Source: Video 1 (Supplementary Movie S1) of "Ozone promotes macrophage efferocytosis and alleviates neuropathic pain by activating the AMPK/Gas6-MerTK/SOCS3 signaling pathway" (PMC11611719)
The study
The authors use a mouse nerve-injury pain model and cultured mouse bone marrow-derived macrophages (BMDMs) to test whether medical ozone affects how macrophages deal with apoptotic cells, and whether AMPK and the receptor MerTK are involved.

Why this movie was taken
It belongs to a live-imaging set comparing BMDMs under different treatments (LPS, ozone, the AMPK activator AICAR, the AMPK inhibitor CC). This one is labelled "saline", presumably the control without LPS or drugs; the paper does not describe each movie separately. BMDMs from wild-type mice are unlabelled and seen in greyscale transmitted light. Neutrophils from mouse bone marrow, made apoptotic with UV, were labelled with BCECF (green), a dye whose fluorescence is pH-sensitive, and added to the BMDMs. Single panel; a white arrow and the label are overlaid. Frame interval, total duration and scale are not given.

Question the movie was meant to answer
How do saline-treated BMDMs and the added apoptotic neutrophils behave towards each other over time?

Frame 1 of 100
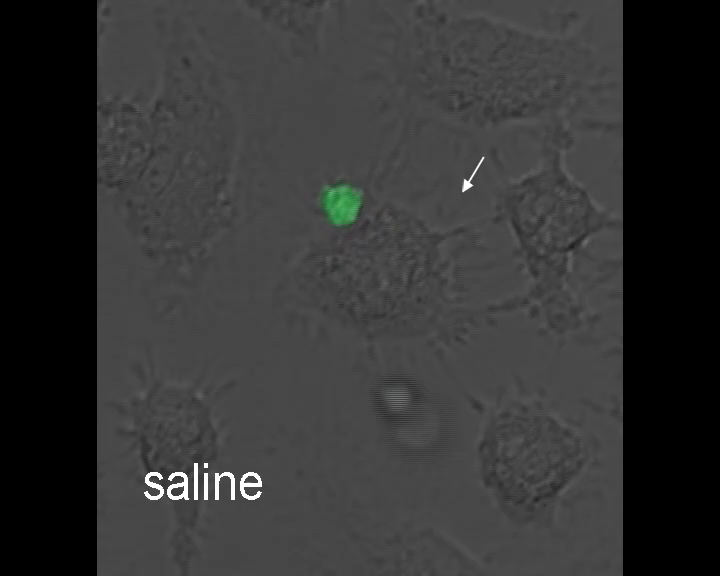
Macrophages clear dying cells by efferocytosis, and this culture pairs adherent BMDMs with a UV-killed neutrophil to test that. In other work, apoptotic cells expose phosphatidylserine, which the bridging proteins Gas6 and protein S link to MerTK on the macrophage. Signalling to Rac then drives actin to build a cup around the corpse, and the sealed phagosome acidifies as it fuses with lysosomes. BCECF, held in the corpse's cytoplasm, is bright near neutral pH and dims in acid, so it can report both where the corpse is and, after uptake, phagosome maturation. Dye leakage or bleaching could also dim it. The saline cells should show baseline clearance without LPS or drugs.

At the start, the one labelled neutrophil lies at the margin of the central macrophage. It is compact and bright, so it still retains dye and has probably not entered an acidic compartment. It looks uningested, with no clear cup around it, although a transmitted-light view cannot tell firm binding from simple overlap. The macrophages are spread and granular, and several extend thin processes, some reaching toward neighbours, as expected of well-attached cells able to probe their surroundings. Whether the central macrophage, or a neighbour, will capture this corpse is still open.

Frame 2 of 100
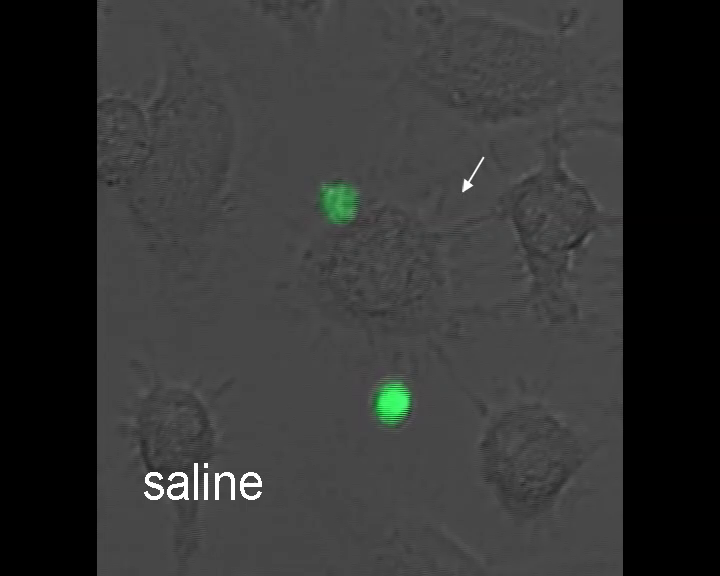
A second apoptotic neutrophil has come within reach of the central macrophage. It probably sank there passively, because a blurred sphere lay at almost the same spot before and a sharp, strongly BCECF-labelled cell lies there now. My earlier count of one labelled neutrophil therefore probably missed this one while it was above the focal plane. Fine processes at the macrophage's near margin point toward it, but a gap seems to remain and no cup is visible, so there is no sign of capture yet.

The first corpse still sits at the opposite margin, slightly dimmer and much weaker than the newcomer. It may have loaded less dye, leaked some through a failing membrane, or become more acidic inside. A small focus change could also explain the slight dimming, so this is not evidence of uptake. The macrophage now has two potential targets on opposite sides.

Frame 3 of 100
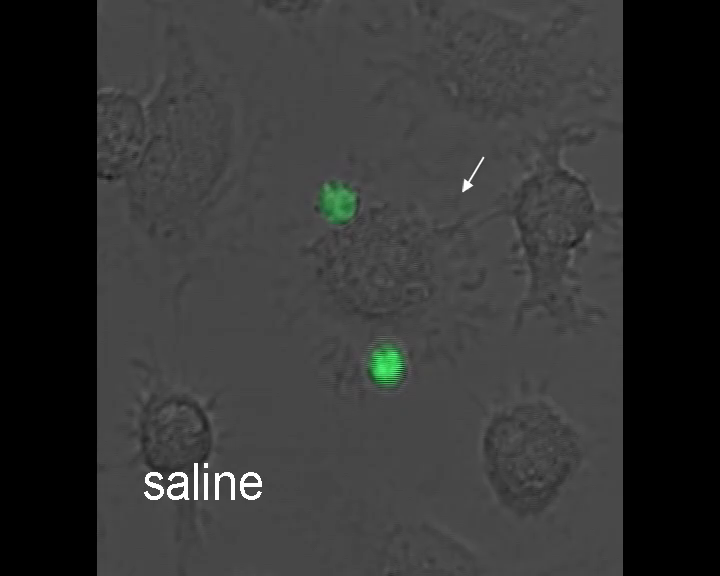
The central macrophage now seems to be engaging the second corpse, which has moved about one corpse diameter toward it and lies among the thin projections at its edge. A UV-killed neutrophil is unlikely to crawl, and the first corpse barely moved, so a shift of the whole field does not explain this. Macrophage filopodia are known to bind particles and pull them in by actin-driven retraction. The processes that pointed at this corpse earlier could have done that here, but local drift of a loosely settled cell remains possible.

The macrophage's thin margin looks more ruffled, with projections on both sides of the corpse, suggesting active protrusion, though a focus change may also make these fine edges clearer. No closed cup is visible, and the strong BCECF signal gives no sign of an acidic phagosome, so this looks like approach or tethering rather than ingestion. The first corpse stays at the opposite margin, consistent with attachment but without visible uptake.

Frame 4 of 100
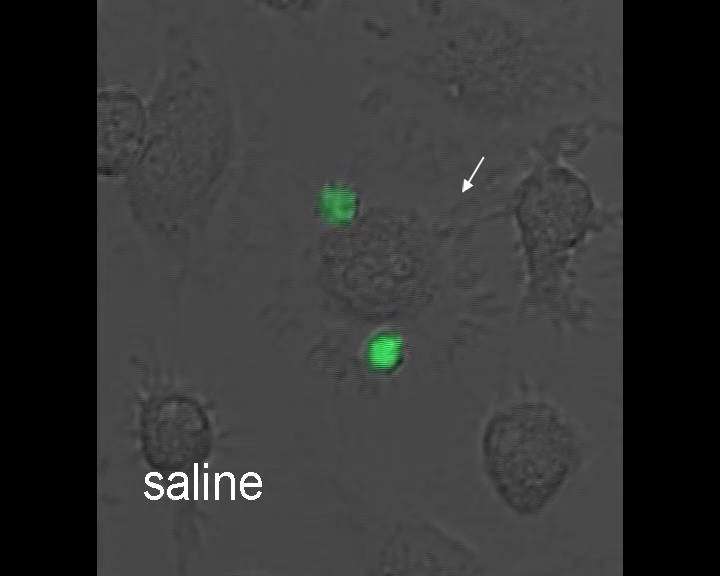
The central macrophage is probably drawing the second corpse inward across its thin margin. The corpse has moved a further third to half of its diameter toward the granular cell body, a smaller step than last time but in the same direction. Two successive inward steps, with the first corpse almost still, make random drift less likely. In other phagocytes, bound particles ride rearward on retrograde actin flow or on retracting filopodia, and either would fit here, though the actin is not labelled.

The macrophage's thin margin is also being remodelled: a curved ruffle on the side facing its neighbour has faded, and the fine projections below it have changed arrangement, as expected of continual actin turnover, although focus may contribute. The corpse is still bright and round, with a narrow gap between it and the cell body and no clear cup, so it is probably tethered at the surface rather than inside an acidic phagosome. The first corpse shows no comparable transport.

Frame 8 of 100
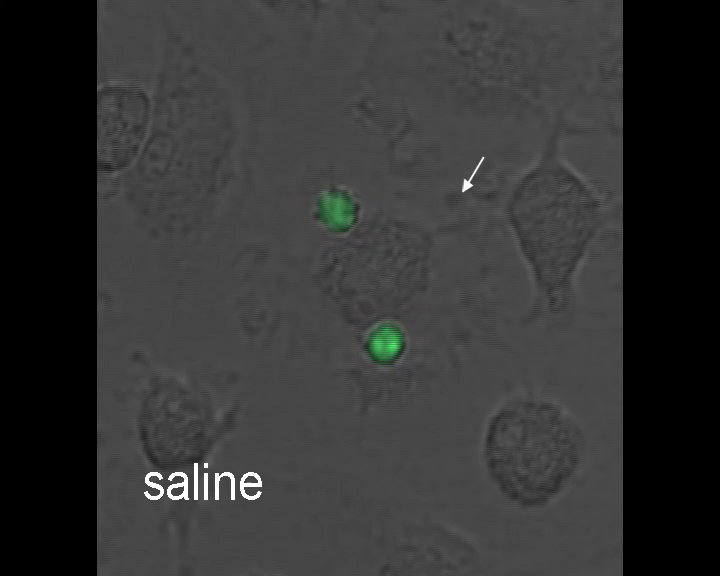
The central macrophage has brought the second corpse up against its granular cell body, closing the gap that remained, though inward movement has slowed to about a fifth of a corpse diameter over this interval. This fits transport ending at a thicker part of the cell, where the corpse would have to be engulfed to go further. The first corpse has shifted slightly the opposite way, also toward the cell body, so field drift cannot explain both. Both corpses are probably attached, and modest contraction of the macrophage may be drawing them together.

Neither corpse shows a clear cup. Both BCECF signals weaken, the second by about a third with ups and downs and the first by about a fifth. Bleaching, focus or changes inside both dying cells could explain a shared decline, so acidification in a phagosome is not established.

The neighbour near the first projections has withdrawn its broad, ruffled foot and become smooth and tapered, while another macrophage has replaced some fine spikes with a thicker protrusion. Edge remodelling is therefore common in these saline cells and is not specific to corpse contact.

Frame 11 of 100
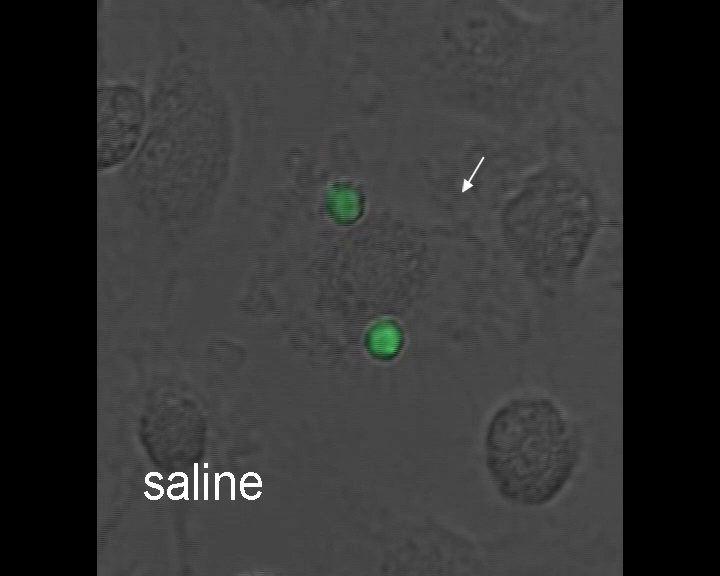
The central macrophage is still holding both corpses at its surface, but inward transport has stalled. The second corpse barely moves against the cell body, while the first slides about a quarter of its diameter along the margin. Their separation is unchanged, so the contraction I suggested earlier has not continued. Receptors may be holding the corpses without yet triggering a full cup. Both stay round and distinct, with no visible engulfment. The first corpse's BCECF signal falls by another fifth, to less than half its starting value, while the second's barely changes. A pale halo has grown around the first corpse over the same frames, so a change in its height is a likelier cause than an acidic phagosome.

The macrophage's thin margin keeps turning over: the fringe beyond the second corpse withdraws, while small folds appear on the flank between the corpses and finger-like projections near the first. This probably reflects actin protrusion shifting around the edge, although focus affects such faint structures. The tapered neighbour progressively loses its tail and becomes broader and rounder, and another macrophage retracts its side protrusion. Neither touches a labelled corpse, so this looks like baseline motility.

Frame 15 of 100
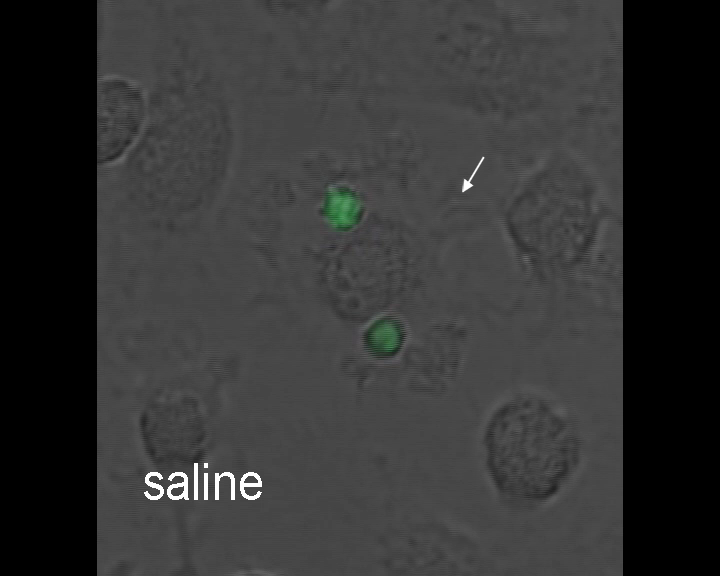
The central macrophage is putting new membrane activity around the second corpse, while its granular body becomes narrower and more sharply outlined. The thin margin beyond this corpse was nearly bare, but ruffled patches now flank it on both sides, the larger one growing over the last two frames. This could be the start of protrusion around the target, but ruffles also come and go away from corpses here, and these do not form a closed cup. Round vacuole-like structures near the same end of the cell body may be macropinosomes, or existing vacuoles coming into focus.

The second corpse loses well over half of its BCECF signal in these few frames, its steepest fall so far, while the first corpse brightens by about a third, so a uniform lamp change or general bleaching does not explain both. The second corpse's dark rim and halo stay equally sharp, which makes a focal shift unlikely. With this corpse still apparently at the surface, dye leakage or acidification within the dying cell is more plausible than phagosome maturation. Both corpses stay in place, so holding without visible ingestion continues.

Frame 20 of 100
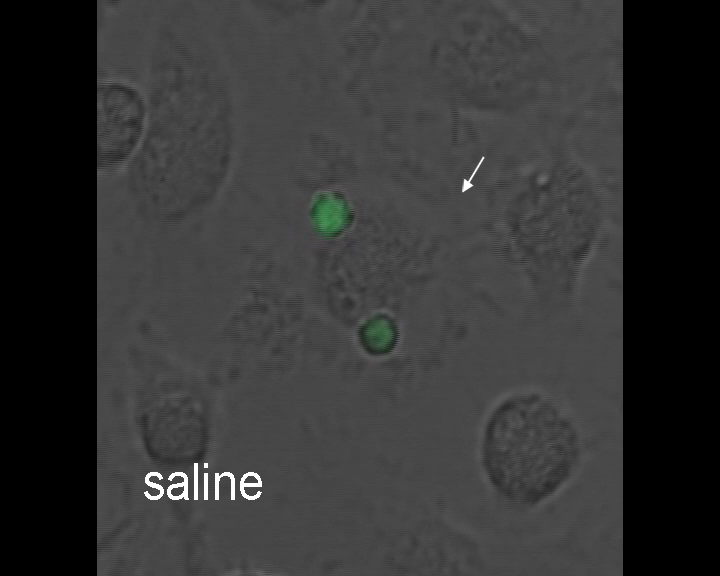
The central macrophage has not turned its ruffling around the second corpse into engulfment. The large ruffled patch beside that corpse collapses early in the interval, which weakens my suggestion that it began a cup. A new patch then builds on the flank away from both corpses, probably at the edge of this macrophage's thin margin. This looks more like actin protrusion moving around the edge than protrusion aimed at a target.

The granular body loses its sharp outline and broadens on one side, suggesting renewed spreading, though focus may contribute. Its round vacuole persists, so it is not a brief focus artefact.

The first corpse slides about a third of its diameter along the margin, while the second barely moves. Both stay round and distinct, suggesting adhesion without ingestion. The second corpse's BCECF signal is slightly weaker, still without evidence of phagosomal acidification. The neighbour nearest the central macrophage, recently smooth and rounded, puts out a new foot and a rougher edge without touching a labelled corpse, so its rounding was reversible.

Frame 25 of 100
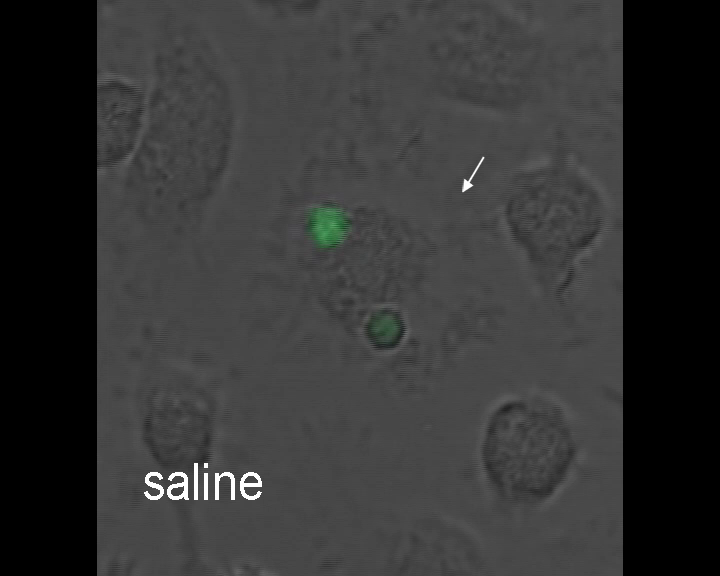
The central macrophage has probably shifted the height of the first corpse rather than begun to engulf it. This corpse moves about a third of its diameter along the granular body and loses most of its remaining pale halo, while the second corpse keeps both halo and dark rim. A whole-field focus shift therefore does not explain the difference. The first corpse also lacked a halo when the movie began, gained one as its BCECF signal dipped, and has lost it again as the signal recovers to nearly three-quarters of its starting value. That reversible pairing fits a corpse moving up and down better than membrane wrapping, and no cup is resolved. The recovery also means the earlier dip was not lasting dye loss, and there is no sign of acidification.

The second corpse also edges inward, bringing the two about a quarter of a diameter closer, perhaps through renewed contraction or inward membrane flow. Its signal falls by another third while it still appears to be outside, which again favours leakage or acidification within the corpse.

The flank ruffle spreads, then disperses, as smaller folds appear beyond the second corpse. The nearest neighbour withdraws its new foot and rounds up with a thin tail, continuing its cycle of protrusion and retraction without a labelled corpse.

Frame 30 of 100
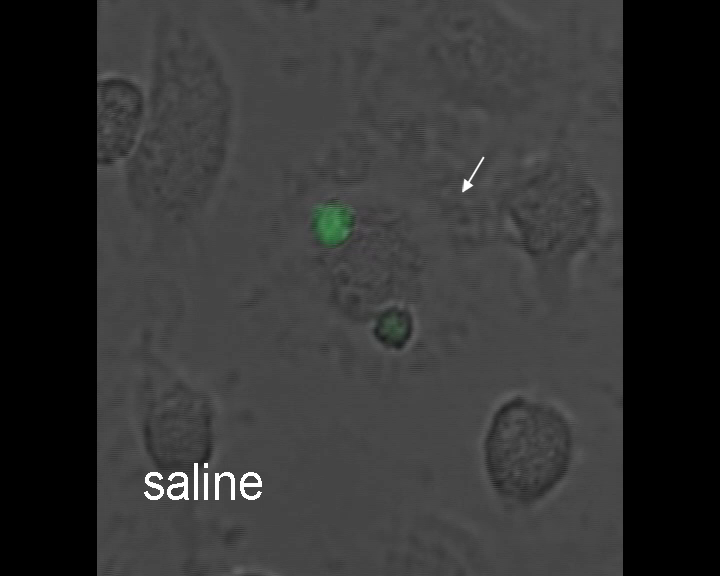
The central macrophage now shifts its granular body slightly toward its nearest neighbour, carrying both corpses with it. A vacuole inside the cell moves the same way by about a fifth of a corpse diameter, while surrounding cells do not share the shift. This supports attachment of both corpses, and their separation is almost unchanged, so the earlier approach has not continued.

The first corpse still lacks its pale halo but goes no further into the cell, and its BCECF signal stays strong, so there is no sign of ingestion. The second dims further, to about a twentieth of its first signal, yet keeps a complete dark rim and halo. It therefore seems to be losing dye, or acidifying, while still outside the macrophage.

Rounded folds arise on the flank facing the neighbour and beyond the first corpse, and a small ring forms near the second corpse then vanishes. These resemble circular ruffles, possibly macropinocytic, rather than phagocytic cups. The neighbour flattens again, its thin tail broadening into a sheet.

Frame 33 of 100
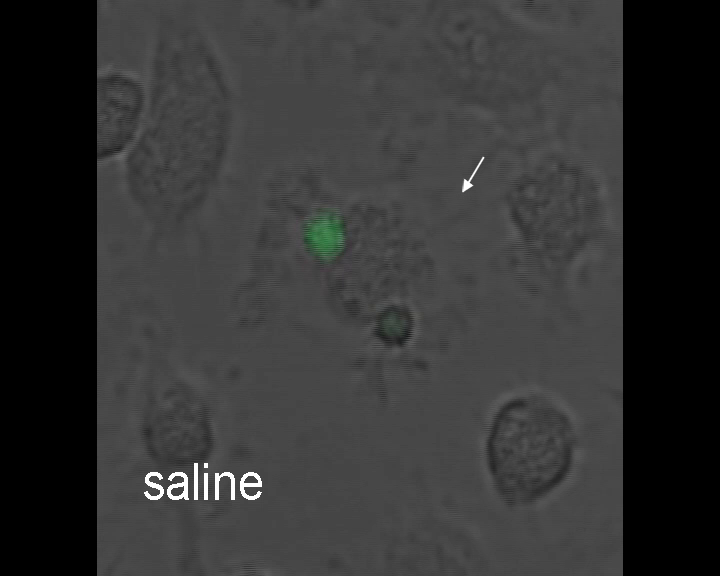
The central macrophage has shifted its protrusive activity to the opposite flank. The folds facing the nearest neighbour disperse, while a broken arc of ruffles appears outside the first corpse and dark, branching folds form just beyond the second. This resembles edge ruffling driven by actin turnover. Although the new folds lie near both corpses, they do not close around either, and earlier ruffles collapsed without uptake.

The first corpse slides about a third of its diameter along the granular body over the last two frames, while the second stays in place. As the granular body broadens slightly the other way, the first corpse is not simply carried with it as before. It may ride on mobile surface membrane or cortical flow, or roll on its attachments.

The first corpse's BCECF signal remains strong, so acidification is not evident. The second loses about half of the little signal it had left but keeps its dark rim, suggesting it is still outside. The neighbour briefly narrows its tail, then spreads with a rougher edge.

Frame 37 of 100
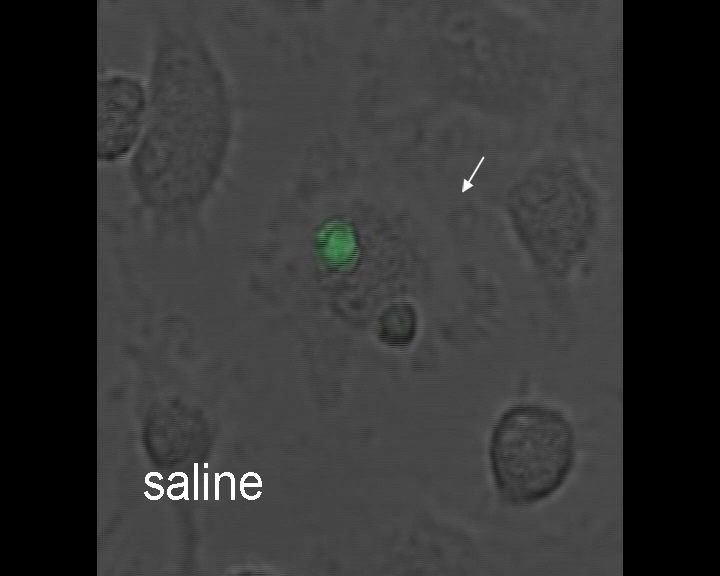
The central macrophage draws the first corpse further inward over its granular body, again without clear engulfment. This corpse moves about a third of its diameter toward the second, which shifts only slightly, so the two end closer together. That fits cortical flow or mobile tethers carrying it across the surface. A dark contour seems to cross its labelled area in the last frame, but that frame blends two moments of a moving corpse, so it shows neither a fold nor a cup. Its BCECF signal stays strong.

The second corpse, now almost without signal, changes on one side only. Its rim facing the granular body pales by about a third while the outer rim stays as dark as before, which a focus shift should not do. The macrophage may be starting to press around it, though no cup is resolved.

The folds beyond the second corpse first thicken into a patch, then spread sideways and fade. The arc outside the first corpse also thins, and a new curved ruffle rises on the flank facing the neighbour. Protrusion therefore keeps moving around the edge, with no lasting focus on either corpse. The neighbour briefly extends a broad foot, then tapers again.

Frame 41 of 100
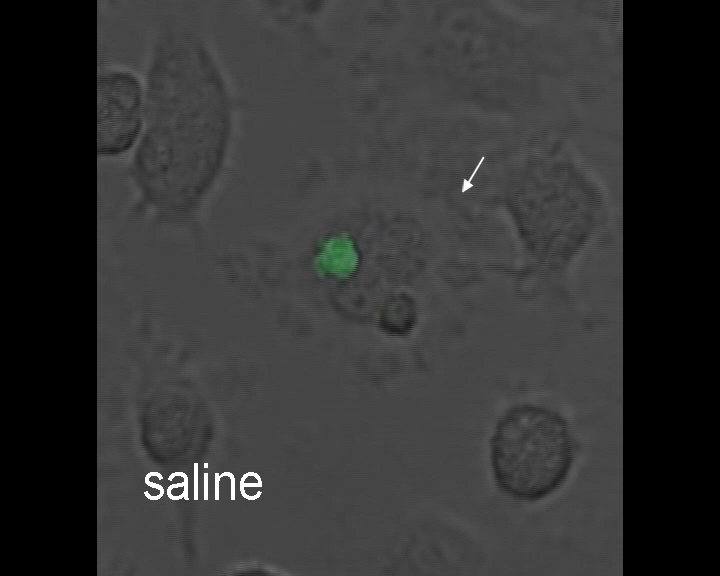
The central macrophage continues to bring its two corpses together and may be starting to take in the second. The first slides about a third of its diameter along the granular body in one main step, while the second creeps a shorter distance toward it, closing their separation by roughly 0.4 diameters. Convergence from opposite sides fits inward cortical flow or contraction acting on surface-bound cargo better than field drift.

The second corpse's rim continues to pale where it faces the granular body and is now less than half as dark there as before the change began, while its outer edge stays dark. Partial embedding of its inner side would look like this; a change in height should affect both sides. The first corpse keeps a strong BCECF signal, which argues against an acidic phagosome. Its labelled area looks lobed, perhaps through blebbing, or because a different level is in focus.

The nearest neighbour reverses its tapering, first raising a curled fold and then spreading a thin sheet toward the central macrophage. Ruffles fill the space between them, but whether the two margins touch is unresolved.

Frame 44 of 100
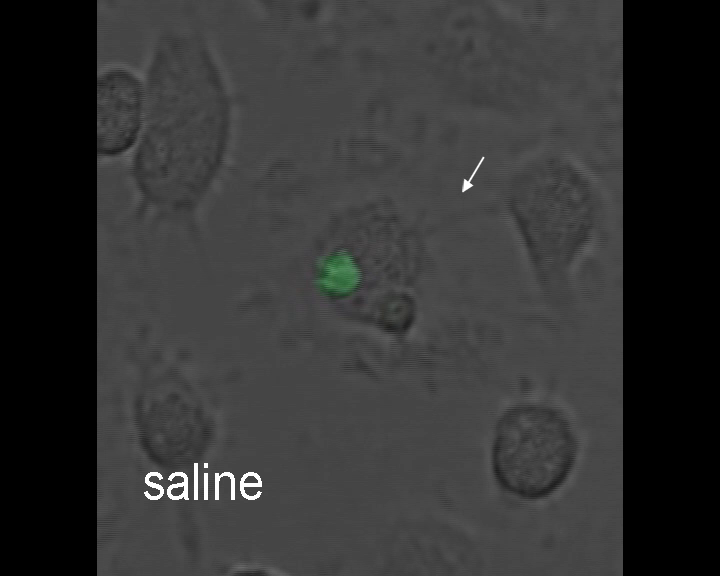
The central macrophage continues gathering its corpses near the vacuole end of its granular body, still without clear ingestion. The first slides about 0.4 diameters while the second barely moves, narrowing their separation by roughly a third of a diameter. The vacuole between them stays almost still as the first corpse comes up beside it, so this is not bulk movement of the cell body; cortical flow carrying surface-bound cargo is a reasonable guess. The brief elongation of the BCECF signal is probably two positions blended in one frame, not the corpse splitting.

The first corpse remains strongly labelled, with no sign of acidification. The second stays almost unlabelled and pale-rimmed on its inner side, with a dark outer edge, so its possible partial embedding persists but does not advance clearly. The granular body becomes better defined and extends slightly away from the second corpse, perhaps through a shape change or focus.

The ruffles facing the neighbour disperse, while new folds form beyond the second corpse and on the opposite flank without enclosing either corpse. The neighbour's sheet folds into a rounded loop, then withdraws, leaving a smooth, tapered edge. Any contact between the two was therefore probably not stable.

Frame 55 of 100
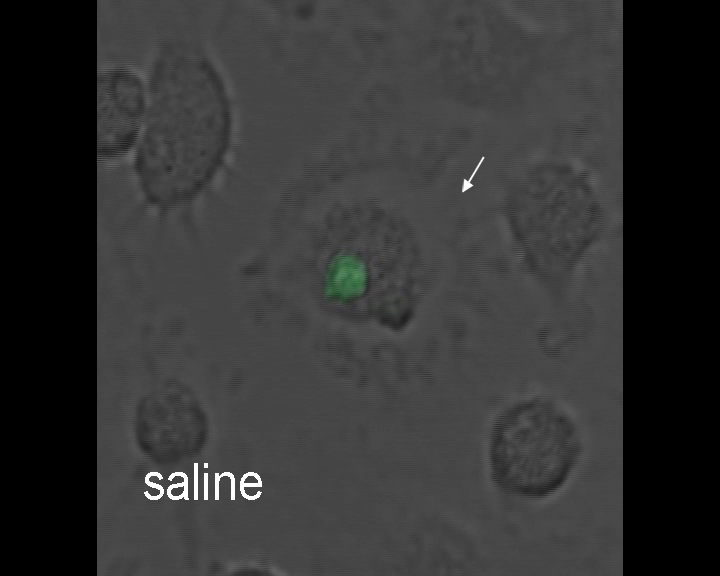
The central macrophage is probably taking in the second corpse, the better candidate for uptake at this point. Its rim had already paled where it faces the granular body; midway through the interval the remaining ring breaks up, leaving an irregular dark wedge on the outer side, and the corpse moves inward by about a sixth of its diameter. Cytoplasm advancing around the corpse could produce this. So could the corpse sinking into the cell without a raised cup, as macrophages do with complement-coated red cells (PMC8191298). Collapse of the corpse remains possible, but the one-sided loss has lasted and deepened, which a passing change in height would not explain well. Its BCECF signal is now undetectable, but it was fading while the corpse still appeared outside, so phagosomal acidification cannot be inferred.

The first corpse moves inward about a fifth of its diameter and now lies within the granular body's outline, above or inside it. It remains strongly labelled, so it shows no sign of acidification.

Ruffles come to ring much of the macrophage's thin margin, resembling broad spreading rather than a targeted cup. The nearest neighbour shortens and roughens, tapers briefly, then broadens, while another macrophage loses its projections and rounds up.

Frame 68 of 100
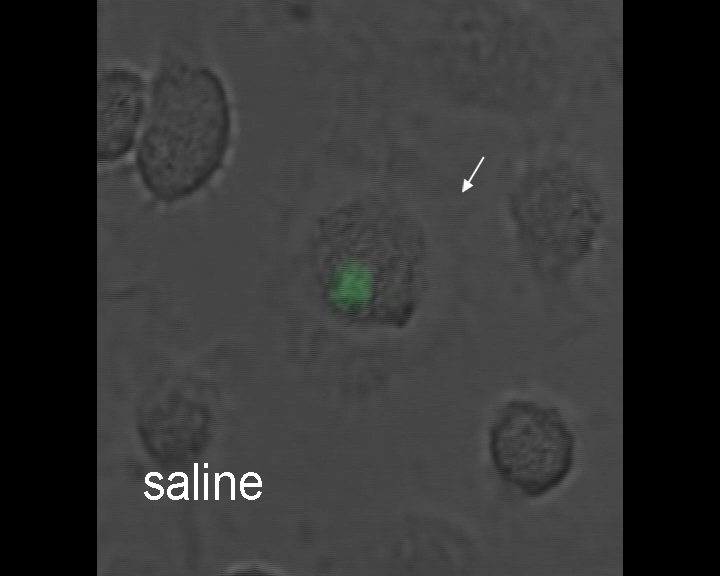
The central macrophage is probably incorporating the second corpse, since the rim loss I flagged earlier persists. The dark outer wedge shrinks to a small corner at the edge of the granular body. A faint round outline can still be traced beside it midway, but by the end the corpse is no longer distinguishable as a separate sphere. Engulfment would explain this, but so would collapse of a leaky corpse against the surface, and no cup or phagosome boundary is resolved. With its BCECF signal gone, the dye cannot decide between them.

The first corpse slips inward by about a quarter of its diameter and stays within the granular body's outline. By the end its labelled area is softer and slightly dimmer, which a change in height could cause, so strong acidification is still not evident.

The broad ring of ruffles is remodelled through the interval, then largely disperses, so the spreading was transient. The nearest neighbour loses its tapered tail and becomes broader, another macrophage rounds up but keeps short spikes, and a previously rounded one puts out a thin, ruffled sheet, all without touching a labelled corpse.

